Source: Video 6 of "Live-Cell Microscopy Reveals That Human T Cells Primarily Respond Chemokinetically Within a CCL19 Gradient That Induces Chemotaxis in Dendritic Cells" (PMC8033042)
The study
The authors use live-cell microscopy in an under-agar assay to study how primary human monocyte-derived dendritic cells (mDCs) and expanded polyclonal human T cells migrate in response to the chemokine CCL19, a ligand of the receptor CCR7.

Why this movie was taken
It is the co-culture, gradient condition. mDCs (red) and T cells (green), labelled with Cytotrack dyes, were loaded together (25,000 mDCs, 50,000 T cells) into the middle of three wells punched in 0.5% agar. CCL19 (100 ng) was put in an outside well to form a gradient by diffusion; the text does not say on which side of this view that well lies. Single panel, 10x objective. Images were taken every minute; the printed clock runs from 0 H to 6 H over 300 frames. Scale bar 100 µm.

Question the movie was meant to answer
How do mDCs and T cells each move over time when both are present and CCL19 is supplied from one side?

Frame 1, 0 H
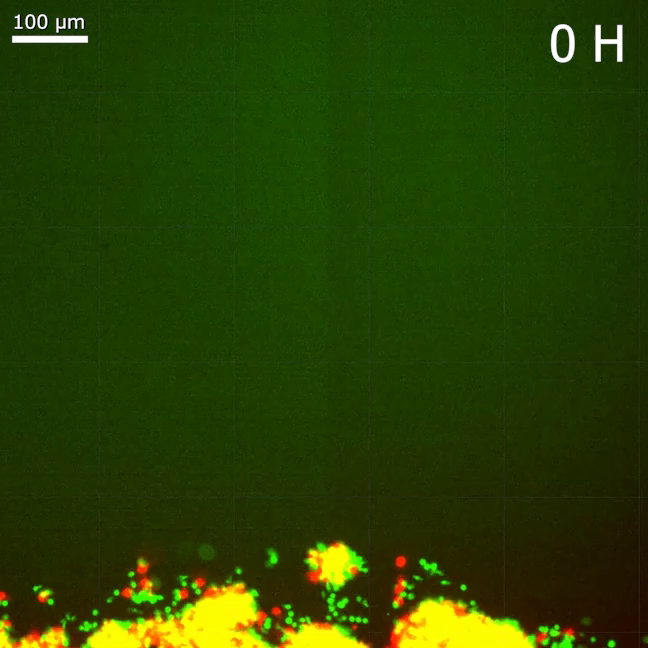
Two CCR7-related leukocyte populations share one starting point here: mature dendritic cells and smaller expanded T cells. In lymph nodes, CCL19 and CCL21 guide both, bringing antigen-bearing dendritic cells among the T cells that scan them. CCL19 binding to CCR7 activates Gi signalling, which polarises actin toward the side of stronger signal; confined cells then crawl in an amoeboid way, pushing the front forward and contracting the rear. CCL19 also desensitises and internalises CCR7 efficiently, so cells may respond to changing concentrations and can themselves remove ligand. Maturation raises CCR7 on dendritic cells, whereas its level on expanded T cells varies, so the two may respond differently. The experiment asks whether each type moves directionally, and how they behave together.

At this moment migration has barely begun, if at all. Nearly all cells sit in dense mixed masses, probably at the loading-well edge, where the two dyes overlap because cells are packed or stacked. A separate mixed cluster, single round dendritic cells and scattered T cells lie just ahead, while the wide area beyond is empty of distinct cells. The clusters could reflect integrin-mediated adhesion or simple settling. The rounded dendritic cells show no clear polarity, and one frame cannot reveal direction or the gradient itself.

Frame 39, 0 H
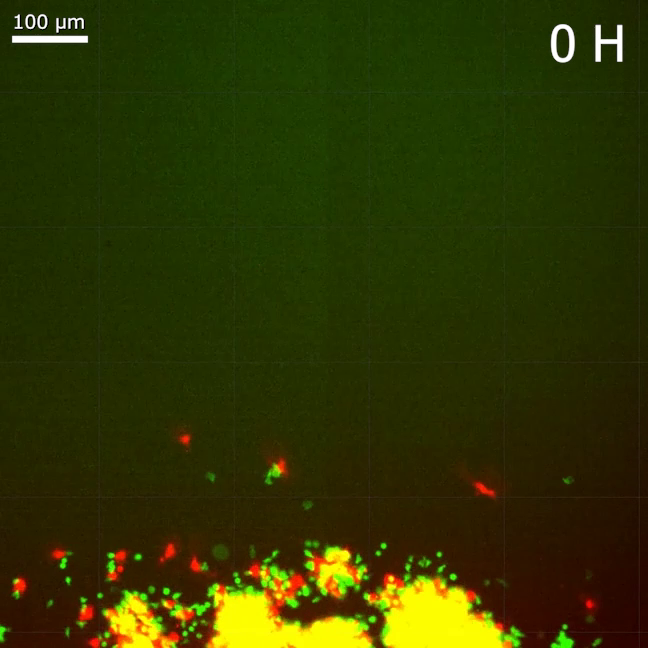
A few dendritic cells have polarised and started crawling out of the loading mass, while most cells of both types stay behind. The leading dendritic cells have changed from round to irregular or elongated and now lie roughly 130-200 µm ahead of the mass. The farthest advances about 115 µm in some 20 minutes, or 5-6 µm per minute, while keeping a fairly steady outward course. This fits CCR7-driven, actin-based amoeboid crawling, but dispersal into empty space would look similar this early, so the gradient is not yet proven as the cause.

One dendritic cell left the separate cluster with several T cells beside it, and they stay close as they shift around it. Adhesion, local attraction or simple carriage could explain this. A few T cells also travel alone, so they do not need continuous contact to advance. Meanwhile the masses loosen and change shape, probably as cells crawl within them and detach.

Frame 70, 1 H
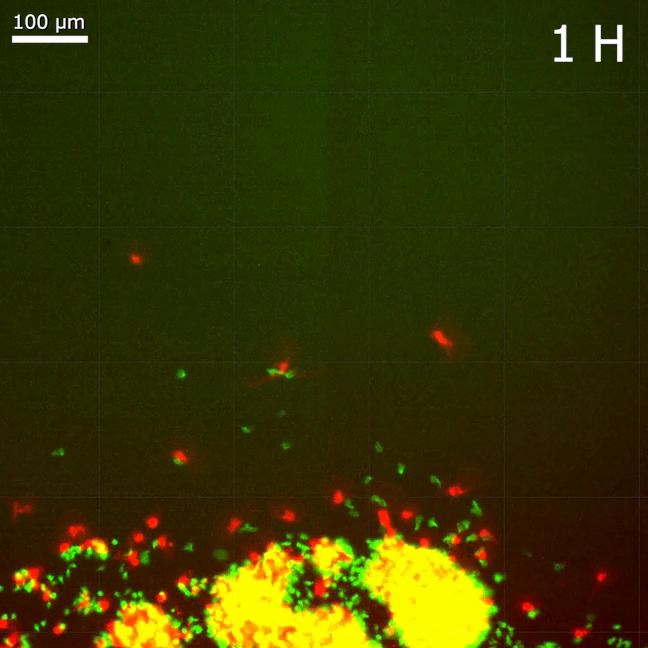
Emigration is shifting from a few pioneers to a broader wave, as more dendritic cells and now many T cells break free of the mass. T cells that sat as round cells along its edge have become irregular or elongated and are crawling off singly, which suggests they are polarising. Some have no dendritic cell beside them.

The pioneers keep heading outward without turning back. Over about 37 minutes the leader covers roughly 230 µm and another about 200 µm, or 5-6 µm per minute, close to the leader's earlier pace. The second often lies stretched across its path and changes tilt, probably as competing actin-rich protrusions steer it. Such persistence favours CCR7 guidance, though crowding at the source could also bias cells outward.

The dendritic cell with attached T cells advances only about 130 µm. The T cells move from its flank to its rear, so they may be holding on or following. Contact might slow it, but one cell cannot show that.

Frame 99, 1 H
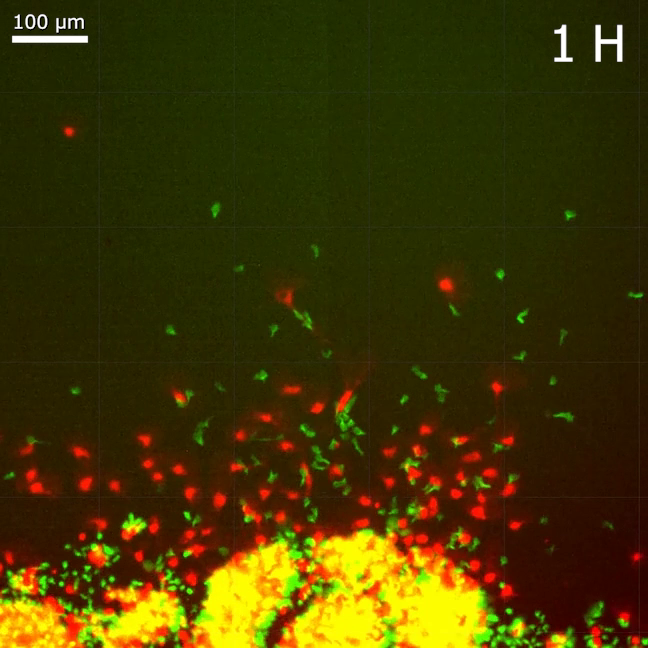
Dendritic cells now leave the mass as a broad wave, while T cells spread faster but along less uniform courses. The bulk dendritic-cell front advances roughly 100 µm in about 35 minutes, near 3 µm per minute, and nearly every freed dendritic cell heads outward. T cells that were near the mass now lie 300-400 µm ahead of it; from step to step they crawl at about 8 µm per minute, roughly twice the dendritic cells' pace, though individual identities are uncertain. Many fan sideways and change shape repeatedly, consistent with a larger random component to their motility. They have passed two of the three early dendritic cells, so they need not be carried.

Contacts also form and break. One T cell moves to the front of the central dendritic cell, then apparently departs; others line its long rear process, and several trail another elongated dendritic cell, suggesting adhesion or following.

The leading dendritic cell persists, but the second briefly backtracks by 20-30 µm before resuming, so guidance is not rigid. Its small net gain without an obvious early partner weakens the idea that contact alone slows these cells.

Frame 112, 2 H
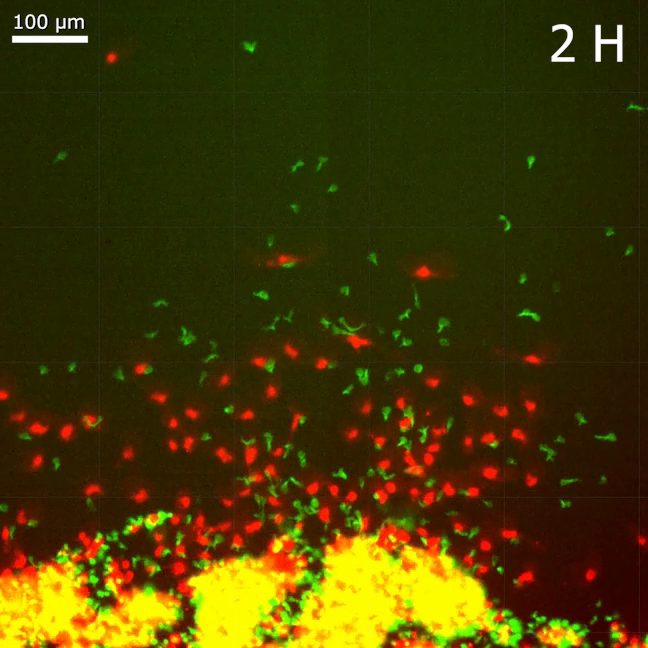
The two populations now separate by speed: T cells run ahead in thin, scattered ranks while the dendritic cells follow as a slower, coherent front. One T cell can be followed for about 220 µm in roughly 16 minutes, near 14 µm per minute, and it overtakes the leading dendritic cell, which covers about 110 µm. This supports the earlier estimate that T cells crawl faster, and shows that some also hold an outward course. Others veer sideways or loop, so their guidance looks variable, perhaps because CCR7 levels differ.

The bulk dendritic front gains about 50 µm, at a steady 3 µm per minute. The second early dendritic cell retreats about 35 µm, then turns outward again, as if repolarising.

T cells detach from the rear of the central dendritic cell, while those behind another end up partly in front of it. Such contacts are therefore at least partly transient. Near the mass, many round T cells remain clustered, probably not yet polarised or held by adhesion.

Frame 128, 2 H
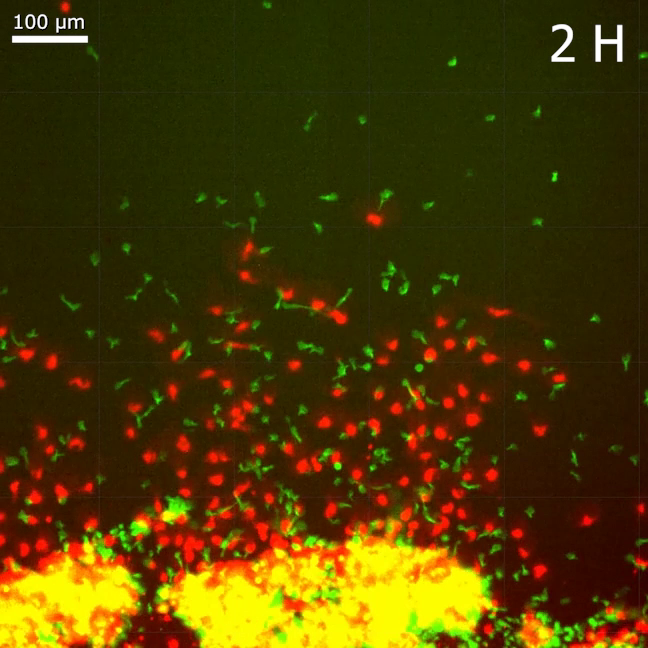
The dendritic cell wave keeps advancing and thickening: its front gains about 60 µm in some 19 minutes, near 3 µm per minute as before. The field behind it fills as more cells leave the mass, so recruitment is outlasting the first departures. T cells still range ahead, and some leave the view.

Two round T cells within the wave stay almost fixed while neighbours pass. This argues against bulk fluid drift and for active crawling; these two are probably unpolarised or damaged.

The leading dendritic cell covers about 90 µm and reaches the edge of view. The second, first stretched sideways, realigns along its path and gains about 70 µm outward, consistent with one protrusion winning. The central one shifts mainly sideways with a T cell overlapping it for much of the interval, and followers nearly catch it.

Near the front, a stretched T cell appears to span two dendritic cells, perhaps adhering to both. Such contacts may slow dendritic cells, but steering could also explain their poor progress.

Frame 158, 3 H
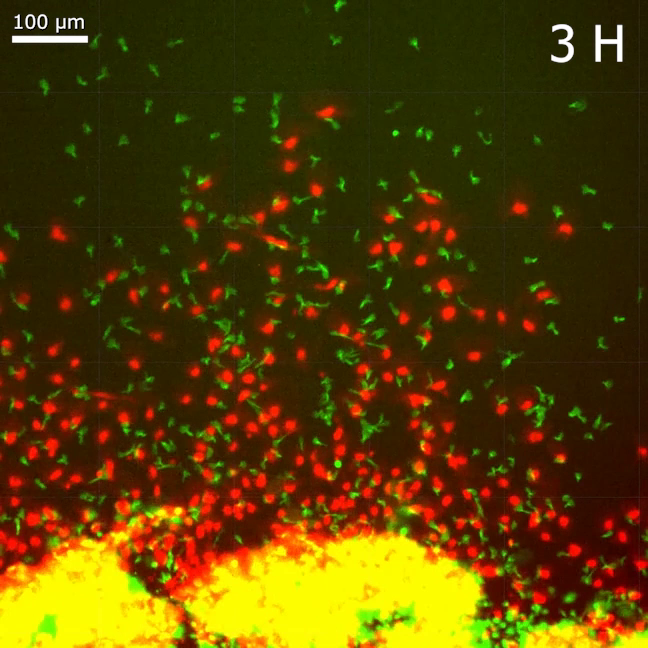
The dendritic cells keep up a collective outward migration, with no sign yet of losing their response to CCL19. Their bulk front gains roughly 120-140 µm in 36 minutes, between 3 and 4 µm per minute, and newly released cells fill the field behind it, including the formerly sparse flank. With the first leader gone from view, the former second pioneer is in front; it gains about 150 µm but veers sideways and briefly backtracks before turning outward again, probably by repolarising. Continued advance through open space weakens crowding at the source as the sole cause.

T cells now occupy both the far field and the dendritic wave, so the populations intermingle despite different speeds. Near the front, several T cells gather around a dendritic cell, line up, then form a compact knot that disperses within about five frames. Such short-lived groups suggest weak adhesion or local attraction rather than stable conjugates.

One of the two stationary round T cells remains fixed; the other is no longer at its position, so it may have begun crawling.

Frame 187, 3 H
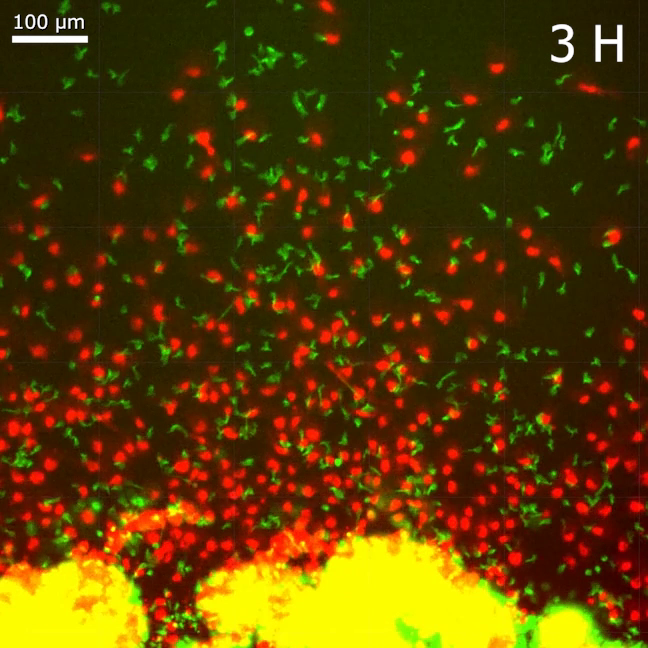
The dendritic cells are still migrating outward, only slightly slower than before, and the wave is now fed from most of the source. Its dense front gains roughly 100 µm in about 35 minutes, near 3 µm per minute, while the pioneers stay quicker. The leader leaves the view, and the two cells behind it each cover about 170 µm on nearly parallel courses, near 5 µm per minute. Such sustained directionality suggests CCR7 signalling persists despite ligand-driven internalisation, probably through receptor recycling, though outward dispersal could still contribute.

T cells no longer form a clear advance rank: many are spread through the wave, and others continue to its outer edge. Their groups still gather and loosen within a few frames, supporting transient attraction or adhesion.

The source is also being remodelled. A mixed strand beside one mass becomes richer in dendritic cells, suggesting T cells left it sooner, and a neighbouring mass draws into a compact ball. Cells remaining there probably hold together by adhesion while others detach.

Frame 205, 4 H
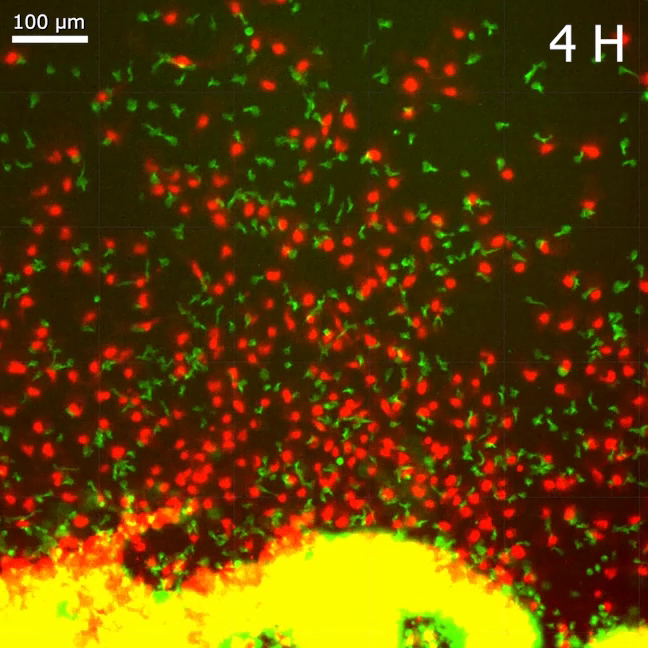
The dendritic cells keep moving outward, but their wave is spreading out rather than just lengthening. Its main body gains roughly 60 µm in about 22 minutes, just under 3 µm per minute, and one bright cell near the leading group covers about 95 µm on an almost straight course. The field just beyond the source thins, most clearly on the two flanks, so departures there now probably outpace release. Such straight paths far from the crowd favour continued CCR7 guidance, though outward dispersal remains possible.

T cells are mixed throughout, and their groups re-form with different shapes every few frames, again suggesting brief contacts. Several round T cells, most near the source and one far out, stay fixed while neighbours pass, so crawling rather than fluid flow carries the others.

The source masses join and a gap opens within one, probably through adhesion and cell rearrangement, although passive settling could contribute.

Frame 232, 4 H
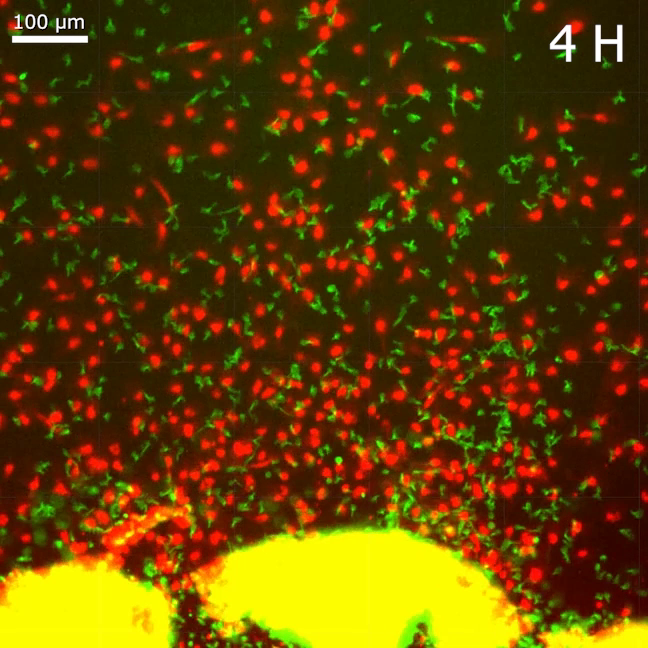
The dendritic-cell wave now reaches the outer edge of the view while the source keeps releasing cells, but it is slowing. Its dense part advances roughly 80 µm in about 32 minutes, near 2.5 µm per minute against about 3 in the first three hours, and the previously sparse outer field fills behind the pioneers. About nine in ten dendritic cells still move outward, which suggests that CCR7 responsiveness persists, although dispersal from a crowded source could add to it. The zone just ahead of the central mass stays dense, so departures outpace release mainly on the sparse flank.

T cells gather near the central mass and within the wave beside it, forming irregular chains between dendritic cells late in the interval. A fresh release, local attraction or brief adhesion could explain this. A few dendritic cells stretch into long, thin shapes, probably because their rear stays attached or opposing protrusions pull. Several round T cells, no longer just one or two, stay fixed amid this traffic, so a small share of T cells may be arresting.

The joined source masses separate again as the side mass rounds up, leaving the mixed strand isolated ahead of it. Their earlier union was therefore temporary; cohesion probably compacts each mass, though cell loss between them may help.

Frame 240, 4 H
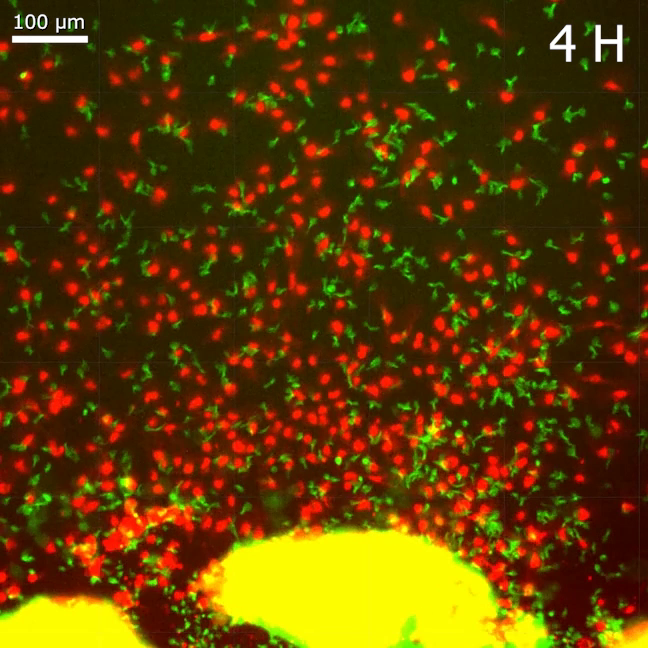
The source is now breaking up at its sides, handing more dendritic cells to the wave. Over about 10 minutes the side mass recedes by roughly 45-70 µm. The dendritic cells along its rim do not retreat with it but stay ahead as loose groups, joining the mixed strand, which breaks into clumps dominated by dendritic cells. Adhesion therefore seems weaker at the rim than within the mass; compaction, emigration or settling could drive the retreat. The opposite mass also draws back, while the central one mainly loosens at its flanks.

Many small, rounded T cells are exposed in the gap between masses, with little sign of outward crawling, so they are probably unpolarised or damaged. In the wave, the round T cell near the central mass and another farther out stay fixed, while crawling T cells regroup beside dendritic cells.

The most stretched dendritic cells are no longer recognisable where they were, so that shape is probably a passing phase of rear release or repolarisation.

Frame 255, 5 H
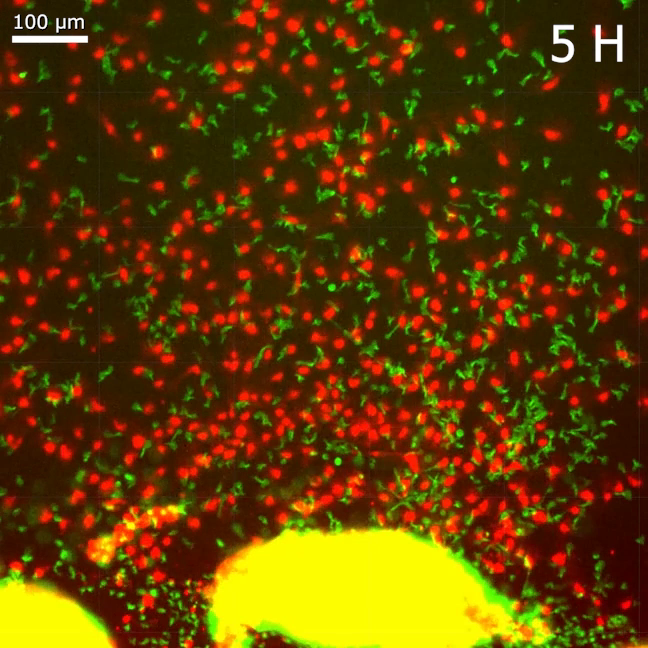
The dendritic-cell wave keeps moving outward but more slowly, and it starts to pull away from parts of its source. Its cells gain only about 35-40 µm in 18 minutes, near 2 µm per minute, and their paths hold the outward direction less tightly than in the first three hours. The strip just ahead of the central mass thins, so release lags behind departure, either because responsive cells are running low or because cohesion holds the rest. The slowing could come from a flattening CCL19 gradient, CCR7 desensitisation or crowding; the frames do not separate these.

The side mass retracts another 40-50 µm beside the gap. Dendritic cells there become sparse while small round T cells remain, suggesting that mobile cells leave and unpolarised or damaged ones stay. The mixed strand draws back into a compact band, so its earlier break-up was partly temporary; adhesion probably rejoins it.

Irregular, crawling T cells are enriched along the opposite flank, perhaps through local release or attraction. Their groups beside dendritic cells still re-form within a few frames, while several round T cells in the wave stay fixed.

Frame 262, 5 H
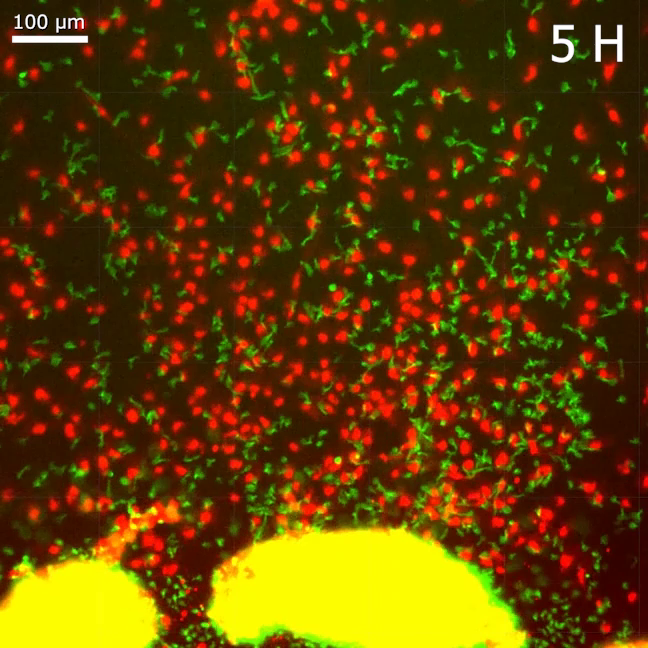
The side mass moves back into the gap, reversing its recent retreat. Its edge advances about 60 µm, mostly within three or four minutes, then slows. This is many times faster than the dendritic cells' outward pace of about 2 µm per minute, so loosely held cells probably slid or settled together rather than crawling individually. It touches the mixed strand and covers part of the gap where small round T cells lay. The retreat before it was therefore largely reversible.

At the central mass, the mixed clump on its far flank merges into a smoother edge, again suggesting cohesion. Along its front, irregular T cells and mixed clumps fill the recently thinned strip, so release there has not ended, though local regrouping could contribute.

The wave itself continues outward, its cells gaining less than 20 µm in these 8 minutes. Several round T cells within it stay fixed, showing that the movement of the side mass was local rather than flow through the whole field.

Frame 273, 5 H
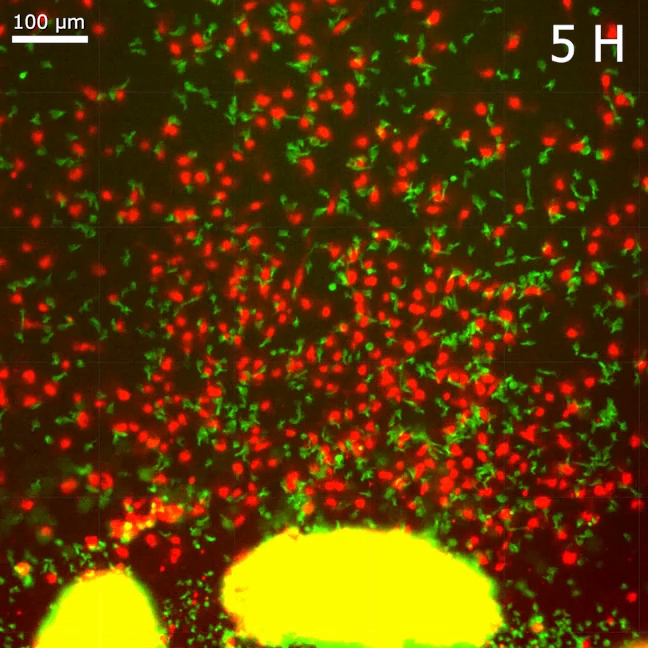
The two source masses draw in while the dendritic-cell wave moves on. Over roughly 13 minutes the outer flank of the side mass recedes by about 50 µm while its gap-facing edge barely moves, so it narrows rather than sliding back. Both ends of the central mass also shorten, by about 20-35 µm. Small round T cells with a few dendritic cells now lie bare beside them. Cohesion or cell loss could explain this, though the dye signal is saturated, so thinning of stacked cells would also look like retreat.

The mixed strand loses its link to the side mass about midway and persists as a separate clump, so their rejoining was again temporary.

The wave gains only some 20-25 µm, just under 2 µm per minute, and the strip beside the central mass's far flank thins, so departure outpaces release there. T cells line up between dendritic cells within the wave, then regroup within a few frames, while several round T cells stay fixed.

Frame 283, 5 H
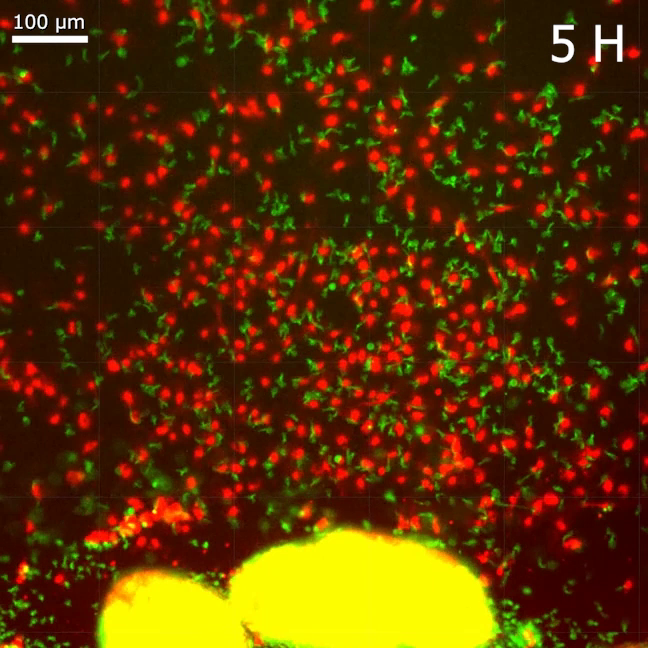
The side mass slides across the gap and meets the central mass, moving as one body. Its outer flank shifts by about 55-75 µm and its gap-facing edge by about 75-95 µm, mostly within some five minutes, after which it stays in contact while the central mass barely moves. That is again too fast for the dendritic-cell wave's crawling pace, so loosely anchored cells probably drifted or settled together in the well; cohesion may keep them as a unit. Small round T cells lie exposed where the mass was, suggesting they adhere to the substrate, while those in the gap are covered or displaced.

Crawling cells ahead seem unaffected. Dendritic cells advance about 20-25 µm, near 2 µm per minute, and the strip before the central mass thins further, so departure still outpaces release. The mixed strand remains separate. T cells lined up along the wave's far flank break up and regroup, some ending around a dendritic cell as a loose ring, which could be brief adhesion or chance crowding. Round T cells within the wave stay fixed, arguing against field-wide flow.

